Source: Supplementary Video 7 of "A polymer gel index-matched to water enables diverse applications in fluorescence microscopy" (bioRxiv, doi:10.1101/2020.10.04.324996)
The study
The authors test BIO-133, a UV-curable polymer with a refractive index close to that of water, as a material for holding living samples (cells, Drosophila tissue, C. elegans) during high-resolution fluorescence microscopy.

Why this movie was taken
It is the adult C. elegans calcium-imaging test. An adult worm (strain AML32, rab-3p::NLS::GCaMP6s + rab-3p::NLS::tagRFP) is held without anaesthetic by suction in a BIO-133 microfluidic channel; no stimulus is described. The head is filmed by dual-view light-sheet microscopy (diSPIM). GCaMP6s, targeted to neuronal nuclei, brightens when calcium rises; tagRFP, used for tracking, is not shown. Left two panels: deconvolved GCaMP maximum projections in grey, lateral (x-y) and axial (z-y). Right two panels: tracked nuclei as spheres in the same two views; sphere size gives dR/R (change in GCaMP/tagRFP ratio over each nucleus's baseline; key 0.2 or less to 2 or more). The meaning of sphere colour is not stated. One volume every 0.8 s, clock 0 to 359.2 s. Scale bar 10 µm.

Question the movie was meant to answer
Can individual neuronal nuclei be followed over time, and does their calcium signal change, in which nuclei and with what timing?

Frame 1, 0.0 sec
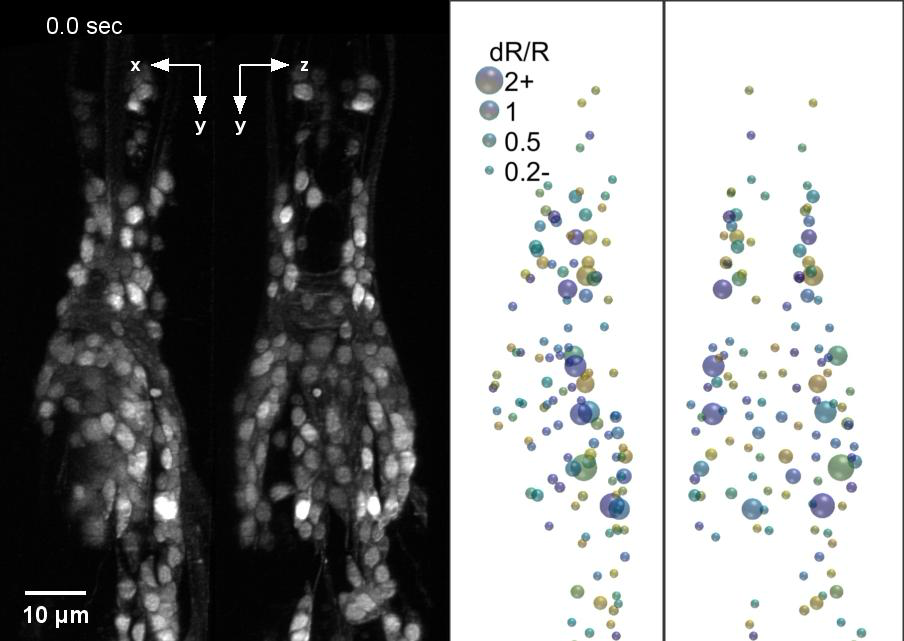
This is the head nervous system of an adult worm, where most of the animal's 302 neurons are clustered in ganglia around the pharynx. Their processes meet in the nerve ring. The anterior nuclei flank a dark gap, probably occupied by unlabelled pharynx, and the faint fibrous band behind it is probably nerve ring, made visible by a little GCaMP outside the nuclei. Larger ganglia spread out behind it.

Worm neurons are known to signal largely through graded depolarisation, which opens voltage-gated calcium channels. Calcium spreads into the nucleus, so nuclear GCaMP6s gives a delayed, smoothed report of activity. With no stimulus described, the recording probes ongoing activity in a restrained, awake worm; in other restrained worms, neurons for forward and reverse commands are active in opposition for long periods (PMC13661047).

At time zero the network is already active in a minority of cells. About 80 tracked nuclei sit at or below 0.3 dR/R, some 20 reach 0.5, and about ten are near 1 or above, mainly behind the nerve ring. Three sets match across the midline at similar levels: one just behind the ring, one in the mid ganglia and the two brightest posterior nuclei. This suggests left-right partners active together. Raw brightness alone cannot show this, since it also reflects reporter expression. One frame cannot tell whether these cells are rising, falling or sustained, and their identities remain unassigned.

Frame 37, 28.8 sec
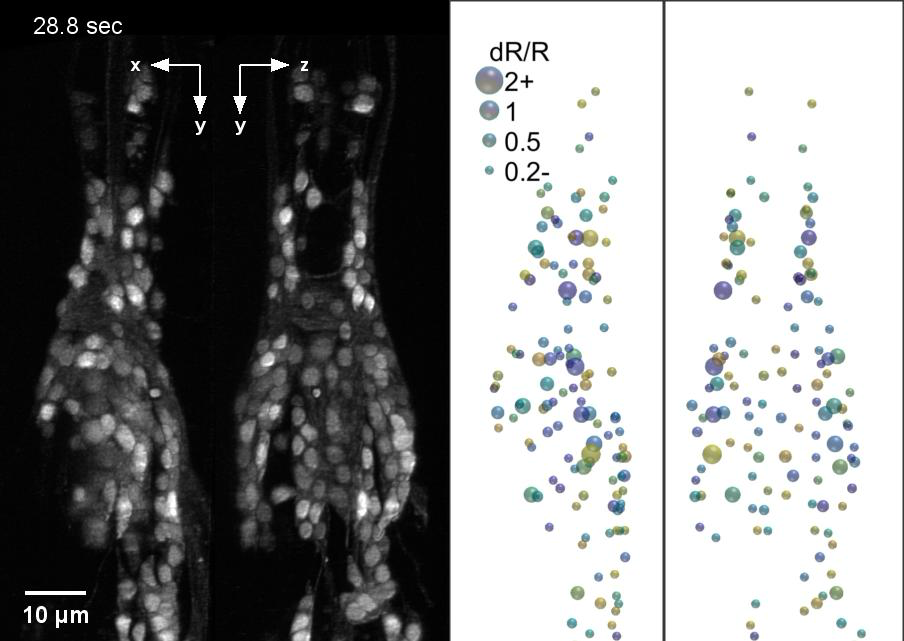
A whole ensemble of neurons is winding down while another begins to switch on. About ten nuclei raised at the start lose calcium together, including three or four pairs that face each other across the midline. The two brightest posterior nuclei, near the probable ventral edge, fall fastest: both halve by about 15 s and approach the lowest size class by 25–29 s. The large nucleus ahead of them drops from about 2 to 0.7, and the pairs in the mid ganglia and just behind the ring sink more slowly, to about 0.5–0.9. This shared decline fits a network state losing its common drive, though settling after the imaging light came on is also possible.

As they fade, a different set rises. A lateral ganglion nucleus passes 1 by about 26 s, its opposite neighbour follows to about 0.8, and a few dorsal cells reach 0.5–0.7. One anterior nucleus beside the ring stays near 1 throughout, so the handover is partial.

Movement is an unlikely cause, because neighbouring nuclei in the same tissue rise and fall in opposite directions. Falling calcium probably reflects repolarisation and clearance by pumps, smoothed by nuclear exchange and slow GCaMP6s. A switch between motor-command states is possible, but without identities or behaviour it remains a guess.

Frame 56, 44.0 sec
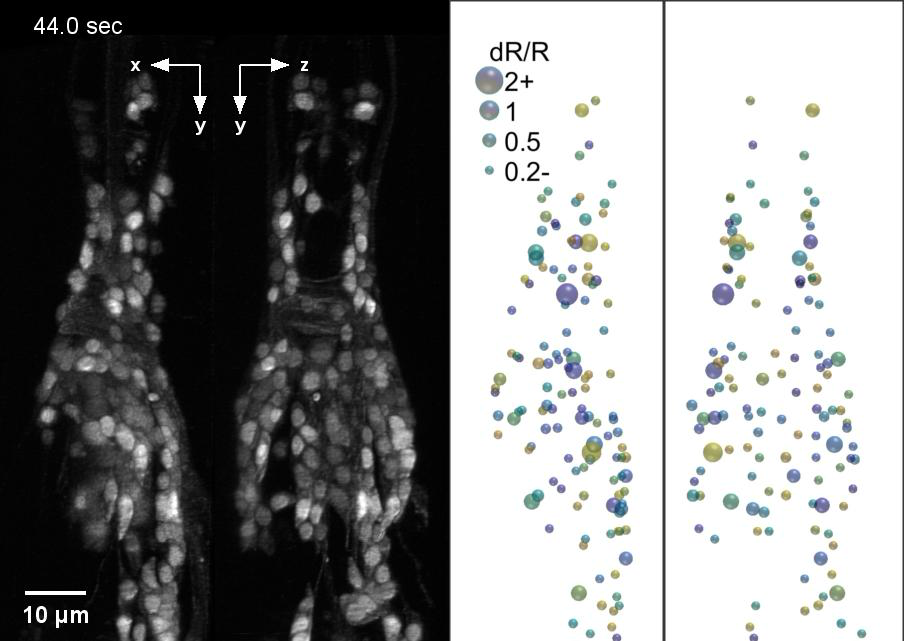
Activity swaps between two groups of neurons at opposite sides of the head. The dorsal cells that rose earlier lose calcium between about 38 and 44 s, one falling from about 0.7 dR/R to the lowest class. As they go, the rear ventral pair that faded by 28.8 s comes back: both nuclei leave baseline together at about 40–42 s and reach roughly 0.6. This near-simultaneous exchange suggests one drive being withdrawn as another begins, possibly through mutual inhibition. The strongest anterior nucleus and the raised lateral ganglion nucleus stay above 1, so their drive persists through the swap.

In the last few seconds, fibres in the nerve ring brighten by about a tenth. This may be calcium entering neurites, where it would appear faster than in nuclei. However, from about 36 s the nose also draws back by nearly 2 µm and the ring by about 1 µm, while the rear ganglia stay put, probably through muscle contraction. Deformation could therefore add to this uncorrected signal.

A nose nucleus also rises to about 0.5, but its increase follows the shortening, its GCaMP image does not track its ratio, and it moves most. Motion is a likely contributor.

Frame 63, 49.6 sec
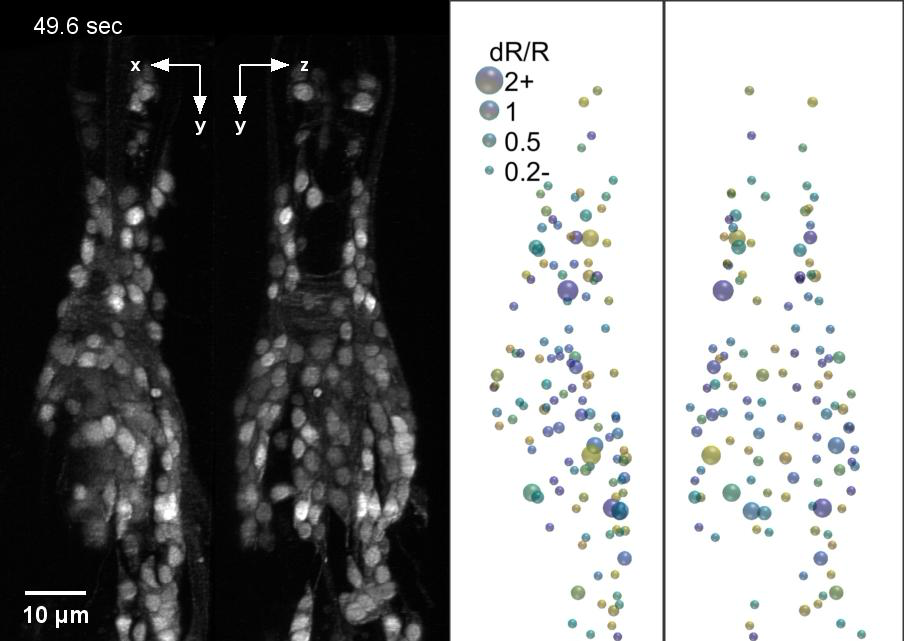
The rear ventral pair keeps gaining calcium together. One nucleus climbs from about 0.6 dR/R to above 1 and its partner to about 0.9, continuing the rise that began near 42 s, so a shared drive to left-right partners is likely. A dorsal nucleus in the rear ganglia joins them, reaching about 0.9. Meanwhile, the pair just behind the nerve ring that was high at the start continues its slow decline to about 0.4–0.5, the last remnant of the opening ensemble. The strongest anterior nucleus and the lateral ganglion nucleus stay at or above 1, so their drive probably persists.

From about 46 s, the front of the head extends again by about 1.5 µm while the rear ganglia hardly move, probably as head muscle relaxes. The nerve-ring glow returns to its earlier level at the same time, which fits deformation contributing to the brightening, though falling neurite calcium remains possible.

The nose nucleus drops from about 0.5 to the lowest class between about 47 and 49 s, during this extension and not before it. Its rise and fall therefore both follow head position, which makes a motion effect more likely than a calcium transient.

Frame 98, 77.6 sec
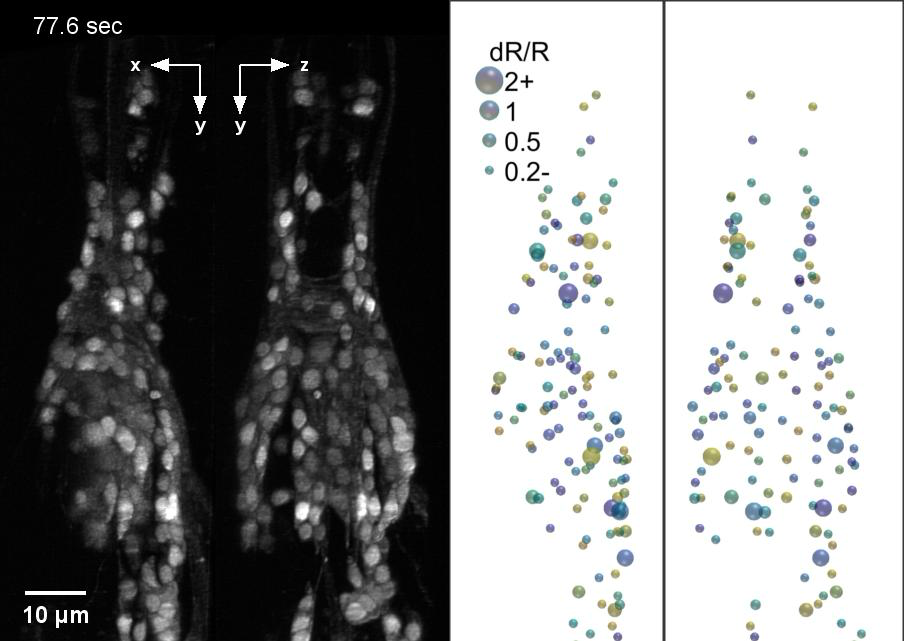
The rear ventral pair reaches a long plateau and then begins to switch off. Both nuclei climb to about 1.2–1.5 dR/R, stay there from about 57 to 73 s, and then fall together to about 0.8–0.9 by 77.6 s. Their matched time course over half a minute strengthens the case for left-right partners with common input. The dorsal rear nucleus that rose with them peaks near 1.2 at about 57–61 s and leaves earlier, dropping below 0.7 by 67 s and to about 0.3 at the end, so it shares only part of their drive. The remaining opening-ensemble cells sink close to baseline.

The strongest anterior nucleus barely changes, staying above 1. Such steadiness over tens of seconds fits sustained depolarisation, though slow clearance of nuclear calcium could help. The lateral ganglion nucleus dips from about 1.1 to 0.6 between 55 and 70 s, then recovers to about 0.9, suggesting that its drive fluctuates.

The front of the head shifts back and forth by up to about 1.5 µm, probably from weak muscle activity. The rear ganglia hardly move, so motion is an unlikely cause of the pair's plateau and fall.

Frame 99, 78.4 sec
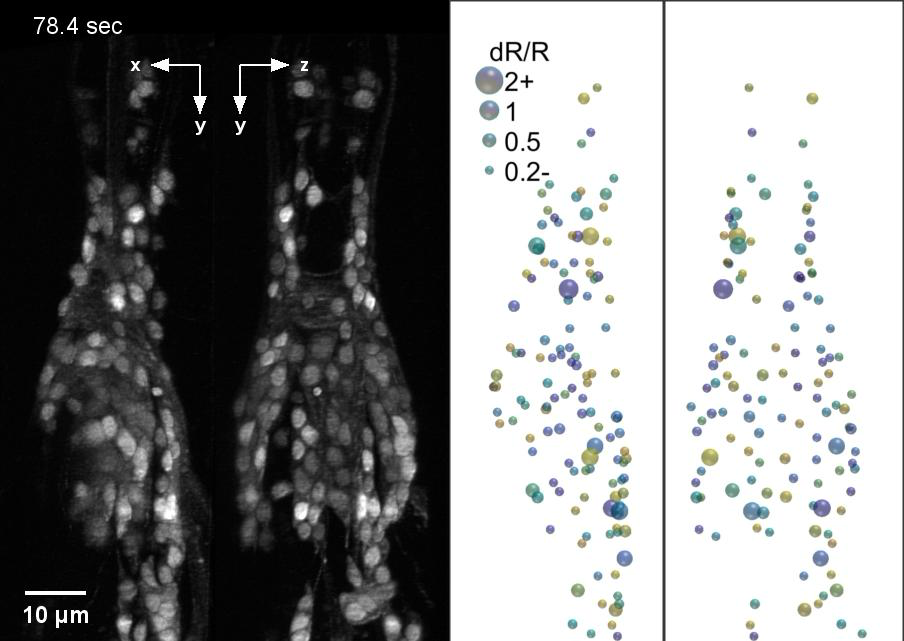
The head stretches forward within a single volume while the activity pattern holds. The nose nuclei advance about 1.3 µm, the nuclei around the pharynx and the nerve ring about 0.7 µm, and the rear ganglia almost none. This graded displacement means the tissue is lengthening, not sliding whole through the channel. Relaxation of head or pharyngeal muscle is a likely cause, though no muscle is labelled and 0.8 s sampling cannot resolve a single contraction.

Through this stretch, the strongest anterior nucleus and the raised posterior nuclei keep nearly the same dR/R. Stable drive would explain this, and slow nuclear calcium exchange and GCaMP6s kinetics would also hide brief changes.

One nose nucleus rises modestly, to roughly 0.4, but its GCaMP image looks dimmer. Because it is also among the cells that move most, this is more likely a motion effect on the ratio than calcium entry, unless the rise persists.

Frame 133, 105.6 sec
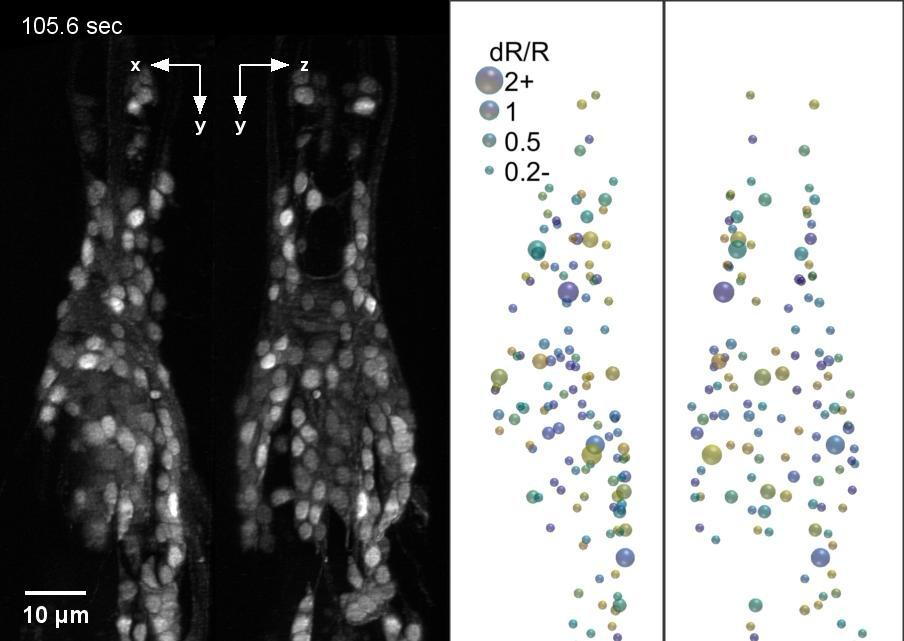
The network swaps again from the rear ventral pair to cells just behind the nerve ring. The two rear nuclei facing each other across the midline keep falling together, from about 0.8 dR/R at 78 s to 0.4 by about 89 s and close to baseline by 96–99 s. Their parallel decay fits left-right partners losing a common drive.

As they fade, a new group comes on in sequence. A nucleus behind the ring on one flank rises from about 83 s, is clearly raised by 92 s and reaches about 0.7, brightening in the GCaMP image too. A dorsal midline cell follows at about 93–99 s, and a ventral midline cell at about 96–102 s. This ordered recruitment could reflect shared input reaching cells with different thresholds, or a relay between them; the movie cannot separate these. The new group overlaps the flank and dorsal cells that were active around 30 s, also while the rear pair was low, so the two groups now look like alternatives.

The strongest anterior nucleus, the lateral ganglion nuclei and a far posterior cell climb to about 1 or above, so their drive persists across the swap. The nose shifts back about 1 µm, but the ganglia that change hardly move, making motion an unlikely cause.

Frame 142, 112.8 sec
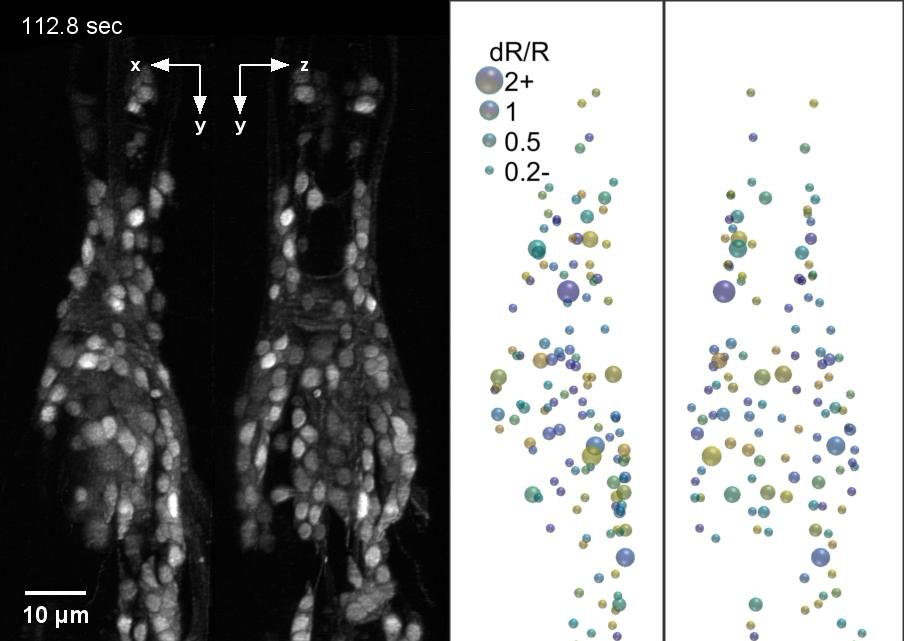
The group behind the nerve ring stays active and spreads slightly, while the rear ventral pair remains silent. Two cells near the midline, one on the dorsal side and one on the ventral side, converge at about 0.8 dR/R as the ventral one climbs from 0.6. They are separated dorsoventrally and not left to right, so they are not left-right partners; they probably belong to one co-active group with slightly different delays. A cell on each flank behind the ring also holds or gains a little, and the dorsal rear nucleus rises from about 0.4 to 0.8.

The main lateral ganglion nucleus eases from about 1.2 to 1, while its opposite neighbour stays at about 1. The changes build over several volumes, as expected if graded depolarisation is smoothed by nuclear calcium exchange and GCaMP6s kinetics.

The strongest anterior nucleus and the far posterior cell remain near or above 1, so their drive probably persists. The nose extends only about 0.5 µm and the ganglia barely move, so motion is an unlikely cause. This looks like adjustment within a continuing state, not another broad handover.

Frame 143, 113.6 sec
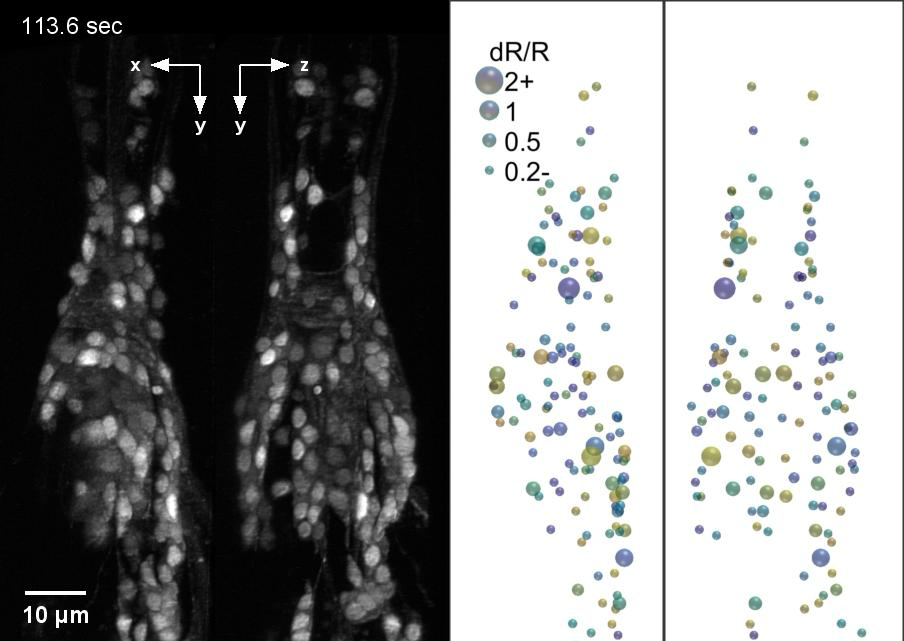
The head lengthens again within one volume, while most of the active set holds. Nose nuclei advance about 1–1.2 µm, those near the nerve ring about 0.5 µm, and most rear ganglion nuclei very little. This repeats the graded stretch at 78 s, so brief relaxation of head or pharyngeal muscle remains a probable cause.

The strongest anterior nucleus and the main raised posterior nuclei keep similar dR/R, as expected if their drive continues. A few other nuclei jump during the same volume: one lateral nucleus behind the ring goes from near the lowest size class to roughly 0.7, and two farther back reach about 0.5. Fast calcium entry is possible, but the lateral nucleus shows no obvious GCaMP brightening to match and the jumps coincide with the stretch, so motion or tracking error could contribute. Only persistence would favour activity.

One nose nucleus dims in GCaMP without a clear ratio change, so this more likely reflects movement than calcium loss.

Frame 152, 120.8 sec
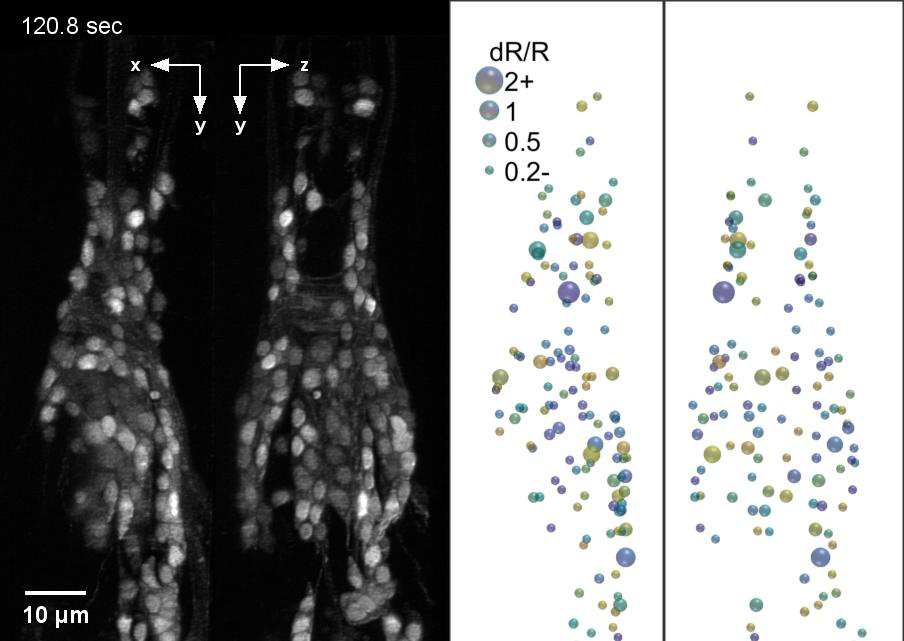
The group behind the nerve ring begins to switch off. Its flank cell drops from about 0.8 dR/R to 0.5 and its ventral midline cell from about 0.7 to 0.4, and a weaker dorsal cell and the dorsal rear nucleus return towards baseline. The dorsal midline cell stays near 0.7, so the group does not leave as one unit. At the end, the silent rear ventral pair begins to stir, one nucleus reaching about 0.35–0.4; if this continues, it would be another swap between the two groups.

The strongest anterior nucleus, the lateral ganglion nucleus and the far posterior cell remain near or above 1, so their drive persists.

From about 115 s the head shortens, the nose moving back about 1.6 µm and the rear ganglia almost none, probably through muscle contraction. Nerve-ring fibres brighten at about 116–119 s, as the group starts to fade. As at 44 s, this could be neurite calcium accompanying motor output or a change of state, or deformation of the uncorrected signal.

The nucleus that jumped with the stretch at 113.6 s holds about 0.6 to 115 s and returns to its lowest class by about 118 s, as the head draws back. A ratio that follows head position favours motion or tracking error over a calcium transient.

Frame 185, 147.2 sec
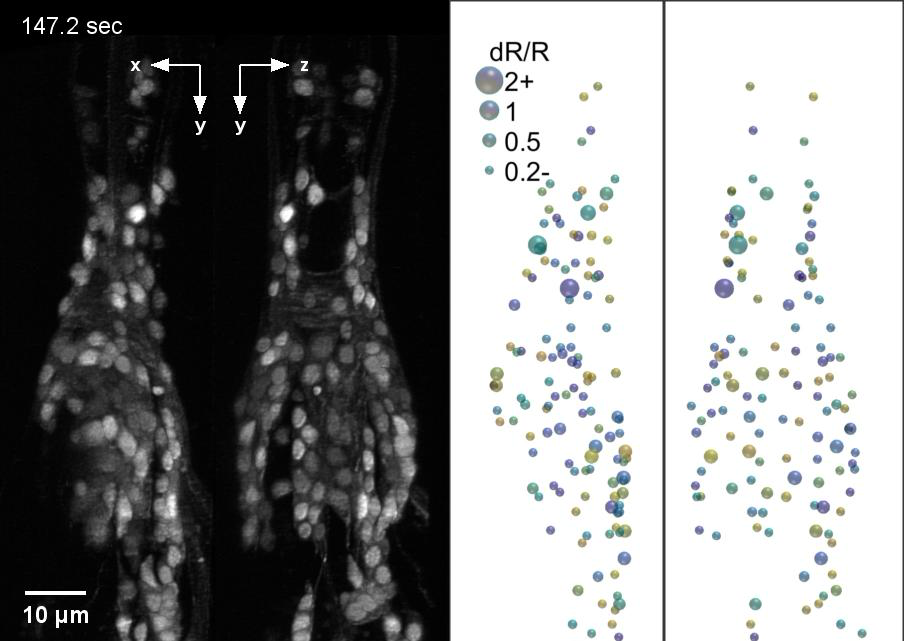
The rear ventral pair has another episode of activity while the group behind the nerve ring is quiet. Both nuclei start together at about 120–124 s and pass 0.5 dR/R at the same time. One peaks near 1.1 at 134 s and the other near 0.8 at 131 s, and both are falling to about 0.25–0.4 by 147 s, with matching GCaMP brightness. Shared timing with unequal size fits common input to left-right partners better than one exciting the other. A lateral nucleus at the ring follows them, reaching 0.5 by about 131 s and easing after 140 s, so it may receive the same drive later or more weakly.

Other drive is withdrawn. The flank and ventral midline cells behind the ring reach baseline by about 128–131 s, a nucleus beside the pharynx fades between about 130 and 145 s, and the far posterior cell falls from about 1 to 0.4 after 132 s. The lateral ganglion nuclei also sink to about 0.4–0.5, so parts of the steady core were long active phases and not fixed levels. The strongest anterior nucleus eases only from about 1.5 to 1.1.

The nose extends about 1.5 µm, mostly after 134 s, while the rear ganglia hardly move, so motion is an unlikely cause of their changes.

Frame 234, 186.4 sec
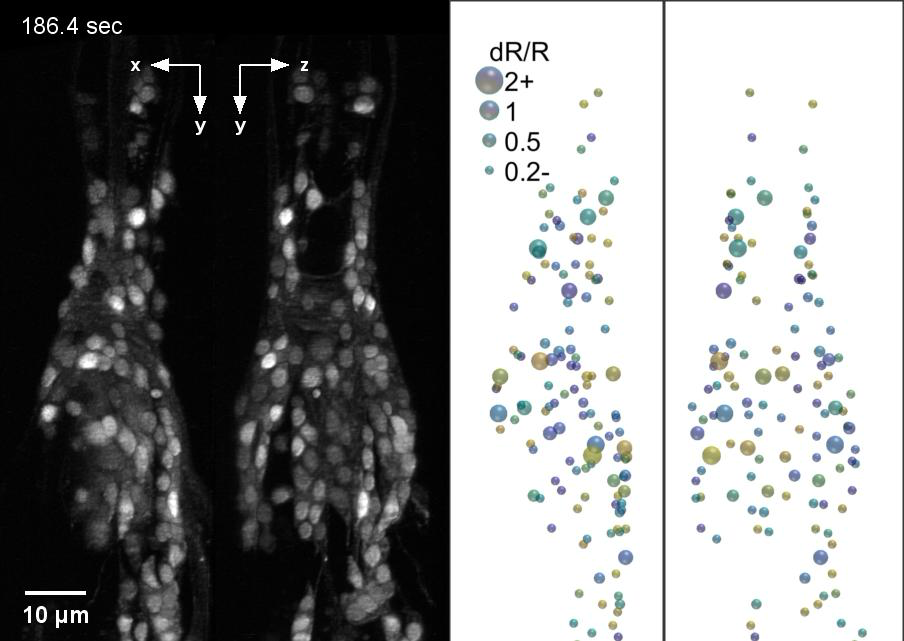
The group behind the nerve ring switches on again as the rear ventral pair falls silent. The flank cell gains calcium from about 153 s and climbs to 1 dR/R by 179 s. Its opposite neighbour and the dorsal and ventral midline cells rise to about 0.6–0.8 by 160–166 s, and a dorsal cell farther back follows to 0.9, joined more weakly by its likely partner. These are largely the cells active at about 92–118 s, in a similar order, so the same ensemble has been recruited twice. The first and strongest of them brighten clearly in the GCaMP image, which supports real calcium entry. The lateral ganglion pair also recovers, one nucleus passing 1 near 182 s.

Throughout, the rear ventral pair stays at baseline and the lateral ring nucleus returns there too. Repeated opposite activity in the two groups suggests mutual inhibition or a common switch between them; it is unlikely to be two unrelated rhythms, though the movie cannot show the connection.

The strongest anterior nucleus loses about half its signal, from 1.1 to 0.6, while two others farther forward hold. The nose moves back about 1.2 µm, largely after 166 s, when most gains had begun, so motion is an unlikely cause.

